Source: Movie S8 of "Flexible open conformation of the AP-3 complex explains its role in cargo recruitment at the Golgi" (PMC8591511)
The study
The authors purify the full-length AP-3 complex from budding yeast, examine its structure by cryo-EM, and use artificial membranes to test what it needs to bind membranes and how it interacts with cargo proteins such as the SNARE Vam3.

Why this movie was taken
It is the condition without AP-3, filmed for comparison with the same kind of membrane after AP-3 is added (a separate movie). There are no cells here. Purified yeast Vam3, labelled with the dye Atto 647N, was reconstituted into a flat polymer-supported lipid bilayer made of a Golgi-like lipid mix (including 1 mol% PI4P), at about one protein per million lipids. Arf1 and Sec7 were left out. Imaging is single-molecule TIRF microscopy. One panel: the bright spots on black are taken to be the labelled Vam3 signal; red lines are computed tracks of Vam3, not a second dye. Frame interval, duration and scale are not stated for this movie, and no clock or scale bar is visible in the frames supplied.

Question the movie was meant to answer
How do individual Vam3 molecules behave over time in this membrane when AP-3 is absent?

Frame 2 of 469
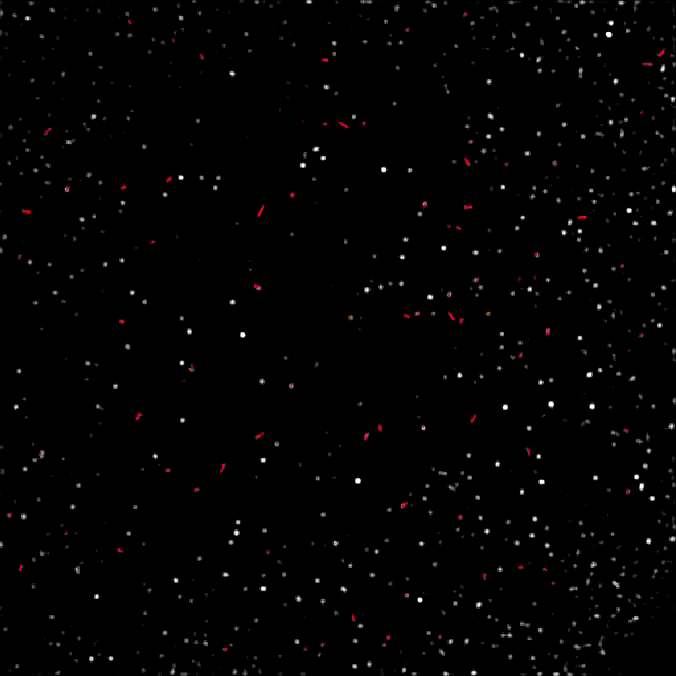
Vam3 is the vacuolar syntaxin-like SNARE of yeast, a protein anchored by a single C-terminal transmembrane helix, with its cytosolic domain carrying an acidic dileucine sorting signal. In the cell, AP-3 recognises that signal at the Golgi and packs Vam3 into carriers bound for the vacuole, where it helps drive membrane fusion. Here that pathway is reduced to cargo and membrane: Vam3 in a Golgi-like bilayer, held off the glass by a polymer cushion that should leave it free to move. PI4P is present, but AP-3, Arf1 and Sec7 are not, so nothing in this mix should recruit or cluster the cargo. The experiment asks how Vam3 moves by itself, the baseline for judging whether AP-3 slows or gathers it.

At the start Vam3 is dispersed as hundreds of mostly separate spots, as expected at such dilution, with no large aggregates. Short track segments on a minority suggest that some molecules have already shifted between frames, while many spots carry no visible track; one frame cannot say whether those are immobile or simply not yet linked. Brightness varies, so some spots may hold more than one Vam3, though uneven illumination could also contribute.

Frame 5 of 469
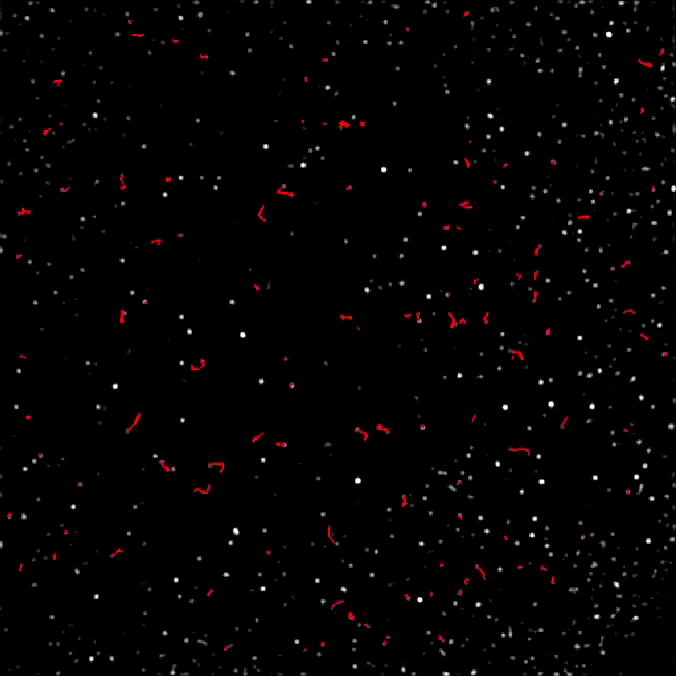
A subset of Vam3 molecules is wandering laterally through the bilayer, as expected for a protein held by one transmembrane helix with nothing gripping its cytosolic tail. Over these three frame steps their short segments grow into bent or hooked paths, pointing different ways even among neighbours. That argues against flow or drift of the whole membrane and suits thermal diffusion, though paths this short cannot prove it.

Many other spots, including most of the brightest, keep the same positions throughout. This partly settles the earlier doubt: many of the untracked spots really are stationary on this timescale. Since AP-3 is absent, it cannot be what holds them. Vam3 is probably caught at bilayer defects, on the support, or in unfused vesicles, where several copies could explain the brightness.

Some paths stop lengthening with no clear spot left at the end, perhaps through bleaching, blinking or a step too long to link. No new clusters form.

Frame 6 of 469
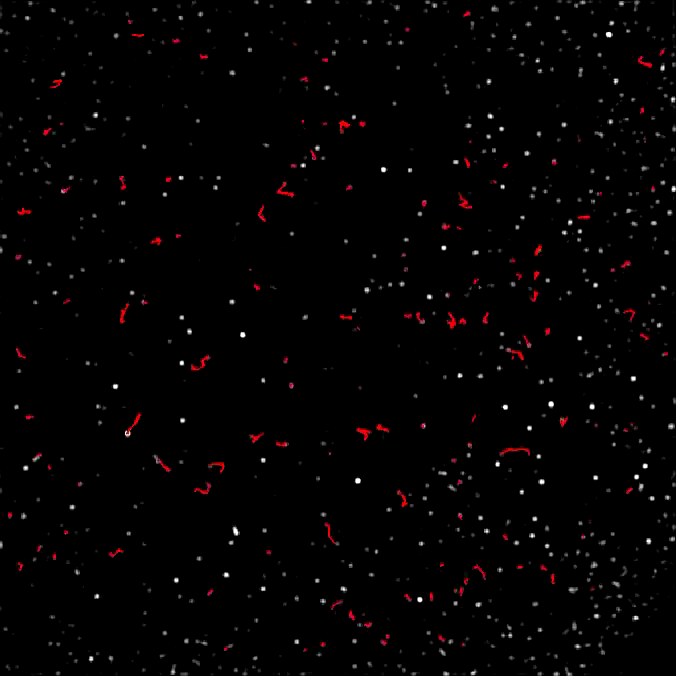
Mobile Vam3 molecules keep changing direction from one step to the next, as thermal diffusion predicts for a protein with nothing steering or gripping it. In the right half of the membrane, one molecule has turned back sharply, folding its short path into a V, while another has curled its arch into a hook. Lower down, the molecule with the longest path there has stepped further the way it was already going. A random walk includes such runs by chance, so this one needs no directed transport. Other paths barely lengthen, and a few not at all. Where no clear spot remains at the end, the trace has probably outlived its signal, so it should not be counted as an arrested Vam3.

The brightest spots again hold their positions, which extends the evidence for a trapped population by one step. No spots visibly gather, and the mobile and stationary pools persist side by side without AP-3.

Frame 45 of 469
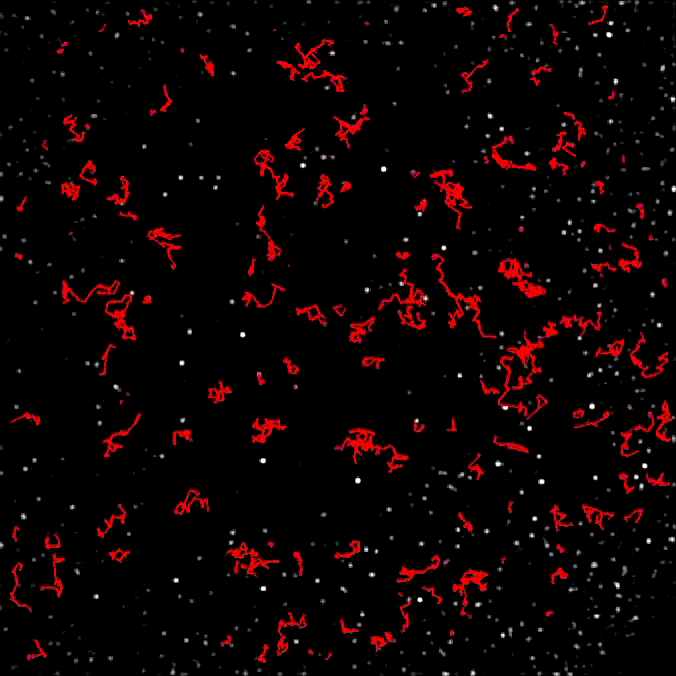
Mobile Vam3 molecules have now explored wide patches of membrane as free random walkers. Their short hooks have grown into branching, self-crossing tangles, because a diffusing molecule often revisits ground it has already covered. A few extended paths cross the right-centre, and neighbouring ones head different ways, so diffusion still fits better than flow. One path in that area folds into two dense knots joined by a short bridge, which could mean brief trapping or just chance revisiting.

The thickening traces record accumulated history, and where they overlap they may belong to several molecules, so they do not show Vam3 clustering. The spots themselves remain dispersed. Some earlier traces have disappeared altogether, probably because tracks are dropped after the molecule bleaches or is lost.

Most of the brightest Vam3 spots have stayed put while their neighbours wandered, strengthening the case for a trapped pool. That pool already turns over: about 20 of roughly 280 bright stationary spots go dark, probably by bleaching though release is possible, and a few light up at new fixed positions, through blinking, capture or arrival.

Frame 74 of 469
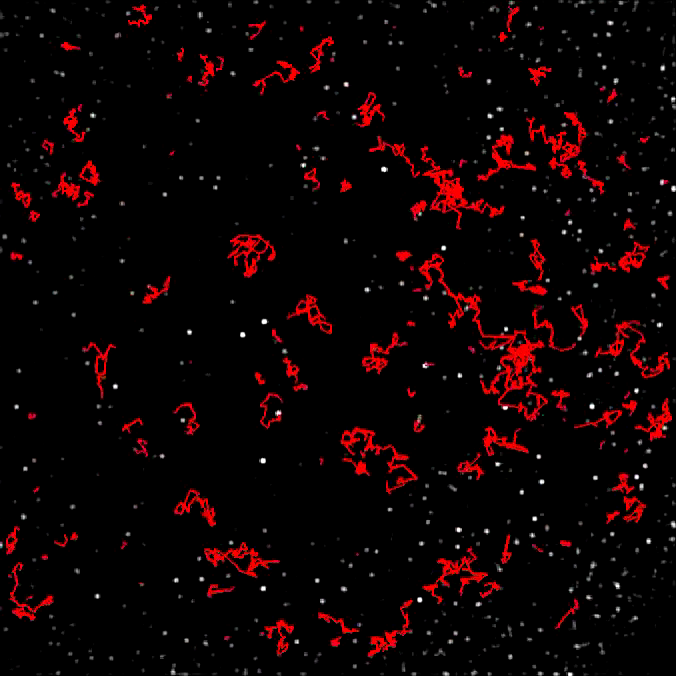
Vam3 keeps diffusing without gathering, and its mobility now looks uneven. One molecule left of centre enters with long, looping steps and soon covers a broad patch, while several others only thicken compact scribbles, including small knots in the upper half that hardly spread. The wide walker fits a protein tethered by one helix in fluid lipid. The knots suggest temporary confinement, perhaps at bilayer defects or contacts with the support, though localisation error around a fixed molecule could draw much the same trace.

The tangles at right-centre and above it grow denser and send arms in several directions, again arguing against flow. They probably combine several molecules' histories, since the spots remain dispersed.

The earlier two-knot path separates about a third of the way through: its upper knot goes in one step, while the lower knot stays and barely spreads. These were probably two neighbouring molecules, of which the lower still looks confined or slow. Many left-side traces also end as new ones start elsewhere, and a large looping tangle at far left vanishes whole in the last step, probably through bleaching or lost linking. Most bright stationary spots persist, although about 16 are lost and about nine appear.

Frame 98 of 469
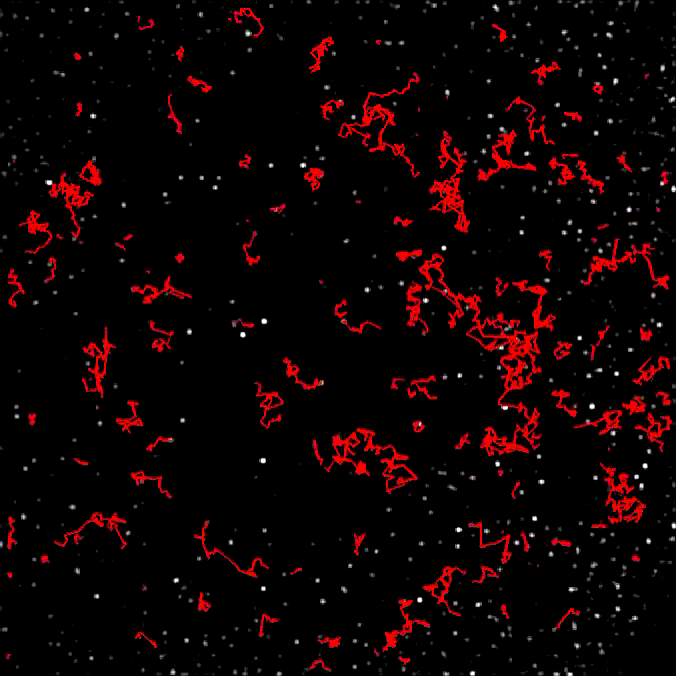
Vam3 goes on diffusing as separate molecules, and the shared tangles now come apart in a way that supports the earlier reading that they overlay several histories. In the upper right-centre tangle, the side arm pointing right vanishes early and the one reaching up and left goes later, while the core remains. The right-centre tangle likewise loses its dense middle and then a neighbouring looped arm. A real Vam3 cluster should leave a bright spot behind, and none appears there.

Above centre, a compact scribble sends arms in different directions, so Vam3 that looks confined for a while may still range widely, although a second molecule could have added an arm. The wide walker left of centre loses its trace partway through, cutting short any test of its mobility.

Most bright stationary spots persist, but one between the upper tangles disappears abruptly. That fits bleaching of one or a few dyes, though release is possible. Nothing gathers Vam3 without AP-3.

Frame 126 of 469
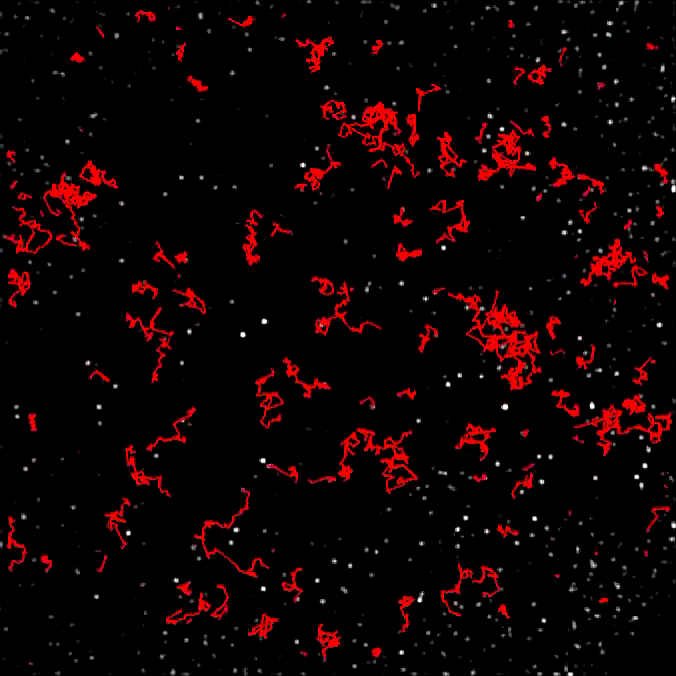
Vam3 keeps diffusing as single molecules, and the largest tangles now break up piecemeal, as overlaid histories should. The dense core of the upper right-centre tangle, which had outlasted its arms, is gone early, leaving a small scribble. The right-centre tangle loses its long upper-left arm, then its detached lower part splits in two and one half vanishes. The big knot near the lower right disappears in stages. None of these sites gains a bright focus, so no lasting Vam3 assembly lay beneath them.

Meanwhile, the open arch near the right edge fills into a compact knot, while a path at lower left extends a long arm away from its earlier track. Random walks produce both, though transient confinement could contribute to the knot. Fresh tracks elsewhere probably come from relinked Vam3 or molecules diffusing into view.

The stationary pool gains members here: about 15 bright spots light up at fixed positions, including one below and left of the right-centre tangle, while about eight are lost. A dye leaving a dark state, newly caught Vam3 or a landing vesicle could each explain an arrival. One spot beside the upper-left tangle flickers and ends dim but still in place, which fits blinking. Mobile and trapped pools still coexist without AP-3.

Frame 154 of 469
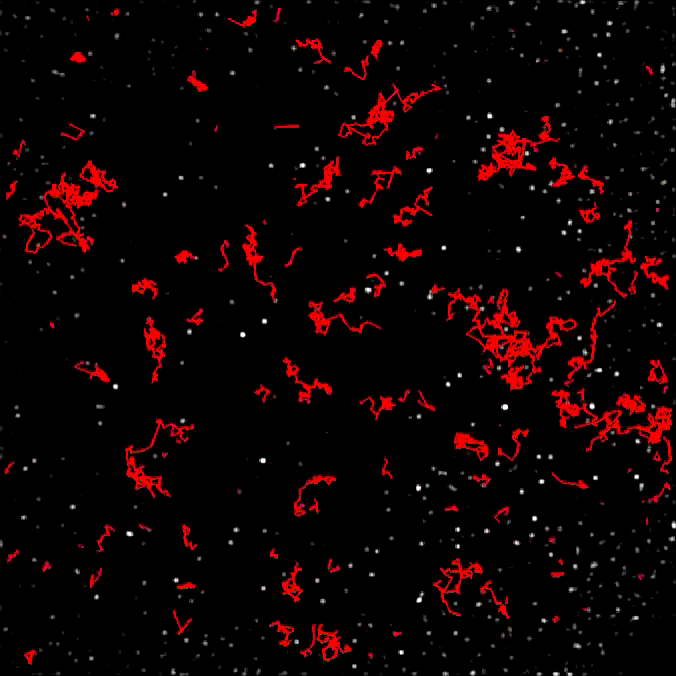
Vam3 keeps diffusing as separate molecules, and some now make long excursions alongside others that hardly spread. Near the right-centre tangle, a long, fairly straight path lengthens toward the hooked trace below it, so it may combine two molecules, while the tangle gains a looped arm on its right. Left of centre, a compact trace sends an arm down and away, whereas one at upper centre reaches up and right. These mixed headings again fit random walks rather than flow.

The knot near the right edge comes apart without leaving a new bright focus, weakening the idea of lasting confinement there. The lower-centre tangle and the long path beside it disappear late and fairly abruptly, as expected when tracks end.

One bright stationary spot appears early, below the upper-right tangle, and then stays put. A trapped dye recovering from blinking could explain it, as could a newly caught Vam3 or a landing vesicle. It is one of about a dozen such arrivals, against about ten losses, so the stationary pool gains members about as fast as it loses them, all without AP-3.

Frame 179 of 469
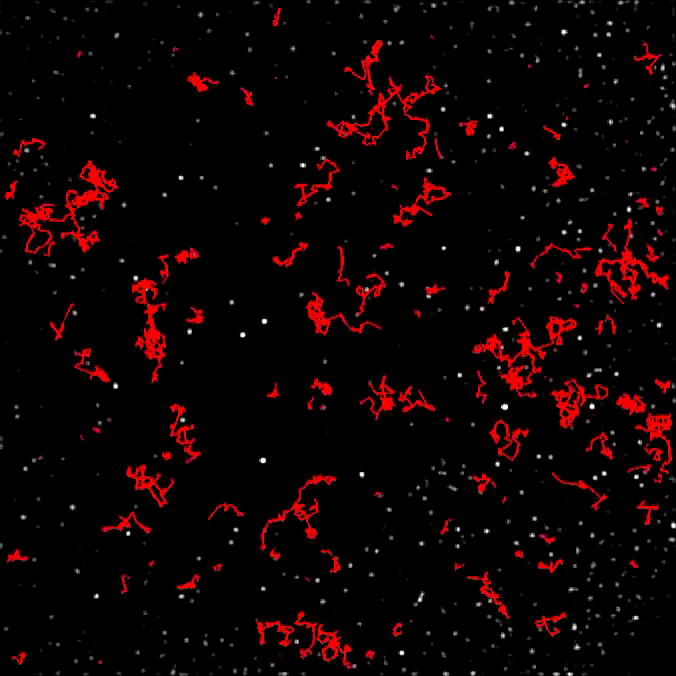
Vam3 keeps diffusing independently, and one suspected merger of tracks now resolves. The long straight path beside the right-centre tangle mostly disappears early, while the hook beneath it stays and continues, so these were probably two molecules whose paths overlapped. The unusually long excursion therefore needs no directed movement.

The upper-right tangle thins and is gone past mid-interval. Late on, the right-centre tangle abruptly loses its upper-left part and much of its crowded middle, leaving separate pieces. Neither leaves a bright focus of gathered Vam3. Bleaching, blinking or failed linking probably ended these tracks.

Other molecules range further: one at upper centre sends a long arm downward, and a lower-centre path extends down and left. These differing headings again favour diffusion over flow.

Most bright stationary Vam3 spots persist, including the one that appeared below the upper-right tangle, so its immobility is more than momentary. Another, just below-left of the right-centre tangle, has gone, through bleaching or possibly release.

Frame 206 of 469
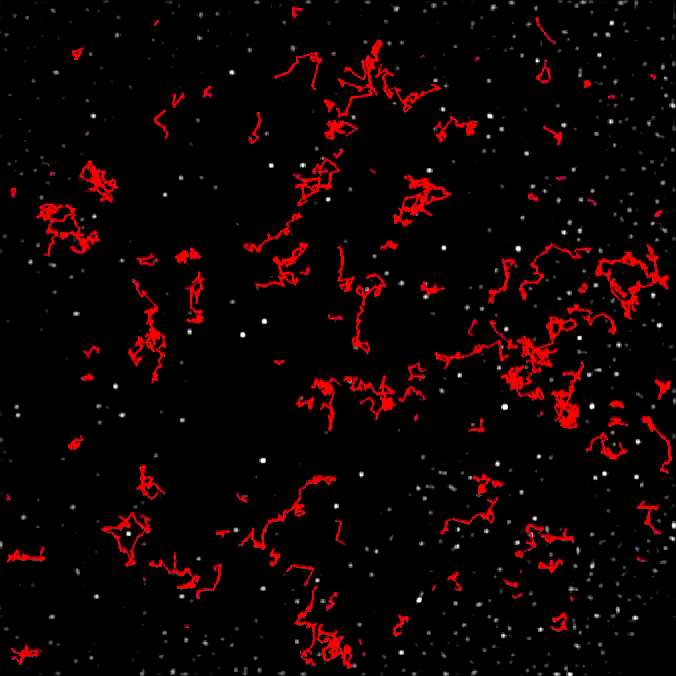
Vam3 keeps diffusing freely, and passing close to trapped spots does not visibly capture it. At lower left, a path closes into a loop around a bright stationary spot, while near the centre the hooked trace around another spot gains a long, fairly direct arm leading downward. If each trace is one molecule, the obstacle is local and probably not sticky to passing Vam3, though overlapping tracks could mimic this.

The compact knots at the lower right edge vanish early without leaving a bright cluster. The tangle above them loses its spike, and then its inner paths, leaving an open ring. The upper-left tangle splits into two. These losses again suggest several molecular histories ending separately through bleaching or failed linking.

The right-centre tangle loses its left knot as a long leftward arm appears within a few frames, then barely lengthens, so a track change may contribute as well as fast diffusion. Most bright stationary spots persist, and nothing gathers Vam3 without AP-3.

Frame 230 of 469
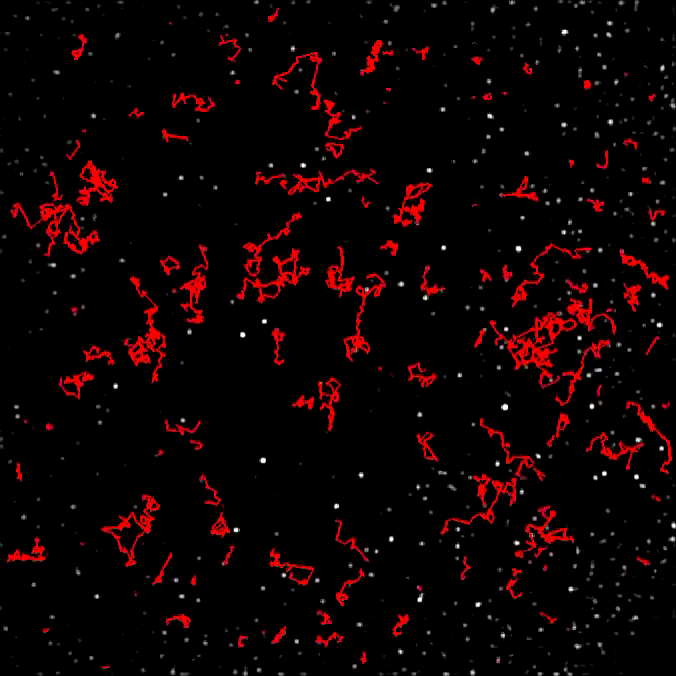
Vam3 keeps diffusing independently, and the right-centre tangle shows both loss and fresh exploration. Its lower-left knot goes almost at once and the long leftward arm soon after, while the core survives and fills out up and to the right. That supports the arm being a separate history that overlapped the core. The dense knot below it also vanishes, leaving an extended path but no bright focus, so Vam3 had probably crossed that ground repeatedly rather than assembled there.

At upper centre, a path lengthens downward as the neighbouring branched tangle shrinks to a scribble. Late on, the bottom-centre tangle disappears within a few frames, and a large walk just below the long central arm vanishes whole in the last step, probably through bleaching or failed linking.

At lower left, the bright spot inside the looped path falls to about a quarter of its signal within the first few frames and is then invisible by mid to late interval. Stepwise loss suggests that the trapped spot carried more than one dye, with each bleaching or entering a dark state, though release is possible. Most other bright spots stay put, so mobile and trapped pools still coexist without AP-3.

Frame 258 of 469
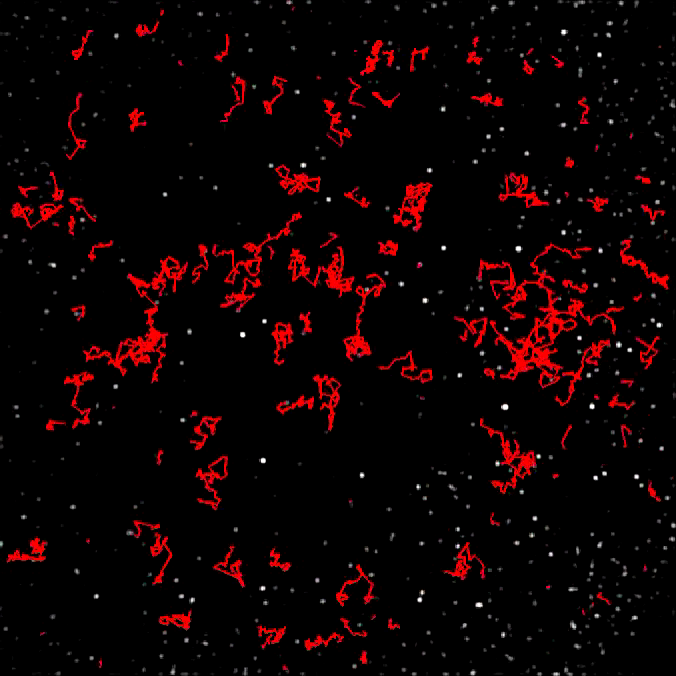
Vam3 keeps diffusing independently, but over unequal ranges. Right of upper centre, one trace mostly fills in the patch it already covered. That favours local confinement, perhaps by a membrane defect, although a random walk can revisit a small area by chance. The long downward arm near the centre stays fixed while its lower end thickens into a knot, so that Vam3 probably made an excursion and then lingered.

Left of centre, a small looping path grows until it joins a neighbouring trace. The dense scribble beside it then largely disappears, with no bright focus left to suggest that molecules had gathered. The right-centre tangle gains arms toward its upper left, whereas an upper-left molecule steps downward before its trace ends, again arguing against a shared flow.

The lower-left looped path vanishes before mid-interval, but the trapped spot it had encircled comes back early, in the same place and at about a quarter of its old signal. So at least one dye there had blinked, and that Vam3 was probably never released. The upper-left tangle loses its lower part, then its large right knot, probably through bleaching or failed linking. Most bright stationary Vam3 spots persist without AP-3.

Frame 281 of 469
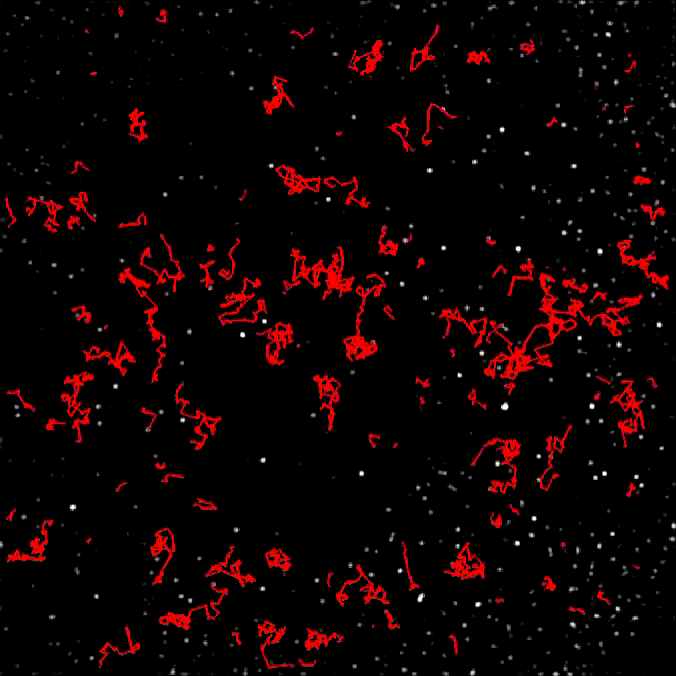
Vam3 keeps diffusing as separate molecules, and one apparent case of confinement weakens. The dense patch right of upper centre loses its tightly filled upper part within the first few frames, while a looser lower piece continues until about mid-interval. It probably overlaid at least two histories, so my earlier reading of confinement there was too strong. No bright focus remains. The knot below the long central arm fills in further without spreading, so that Vam3 still appears to linger, by trapping or by chance.

The right-centre tangle thins in stages: its lower-right hook goes first, and much of its upper-left part and upper arch disappear late, while arms lengthen both leftward and rightward. Near the right edge, short segments grow into a branched path, and below the tangle another molecule explores downward. These mixed directions again favour diffusion over flow.

Most bright stationary Vam3 spots hold position, so mobile and trapped pools still coexist without visible gathering in the absence of AP-3.

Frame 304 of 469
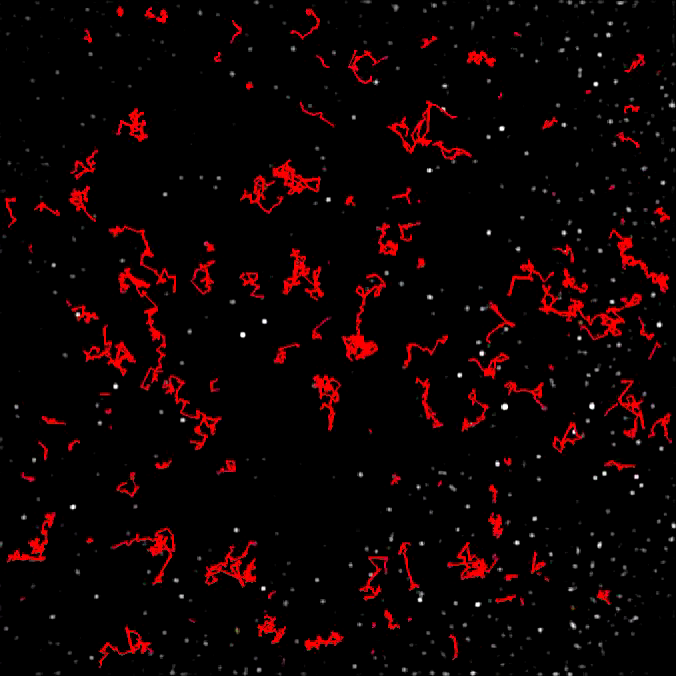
Vam3 keeps diffusing independently, and the oldest crowded site, the right-centre tangle, breaks apart. Its dense lower-left core and the bridge above it vanish in a single step late in the interval, exposing short separate paths and only small fixed spots at the margins. The lost trace had been drawn in order, from its upper right, across the bridge and then into the core over the last seventy or so frames. It was therefore probably the long walk of one Vam3, which recrossed the core many times, rather than an assembly.

Below it, two neighbouring molecules curve toward each other, one down and right, the other down and left. Their traces end close but remain separate. Opposed motion at such short range argues against local flow. At upper centre, two neighbouring traces join while an arm extends down and right, probably overlapping histories. The knot below the long central arm still barely spreads, so lingering there remains possible.

Among trapped spots, one in the lower-left centre dims and then disappears early, while another in the lower centre dims late without clearly moving. Such partial loss fits bleaching in a spot carrying several dyes, supporting the idea that some bright spots hold more than one Vam3, although focus or dye fluctuation could contribute.

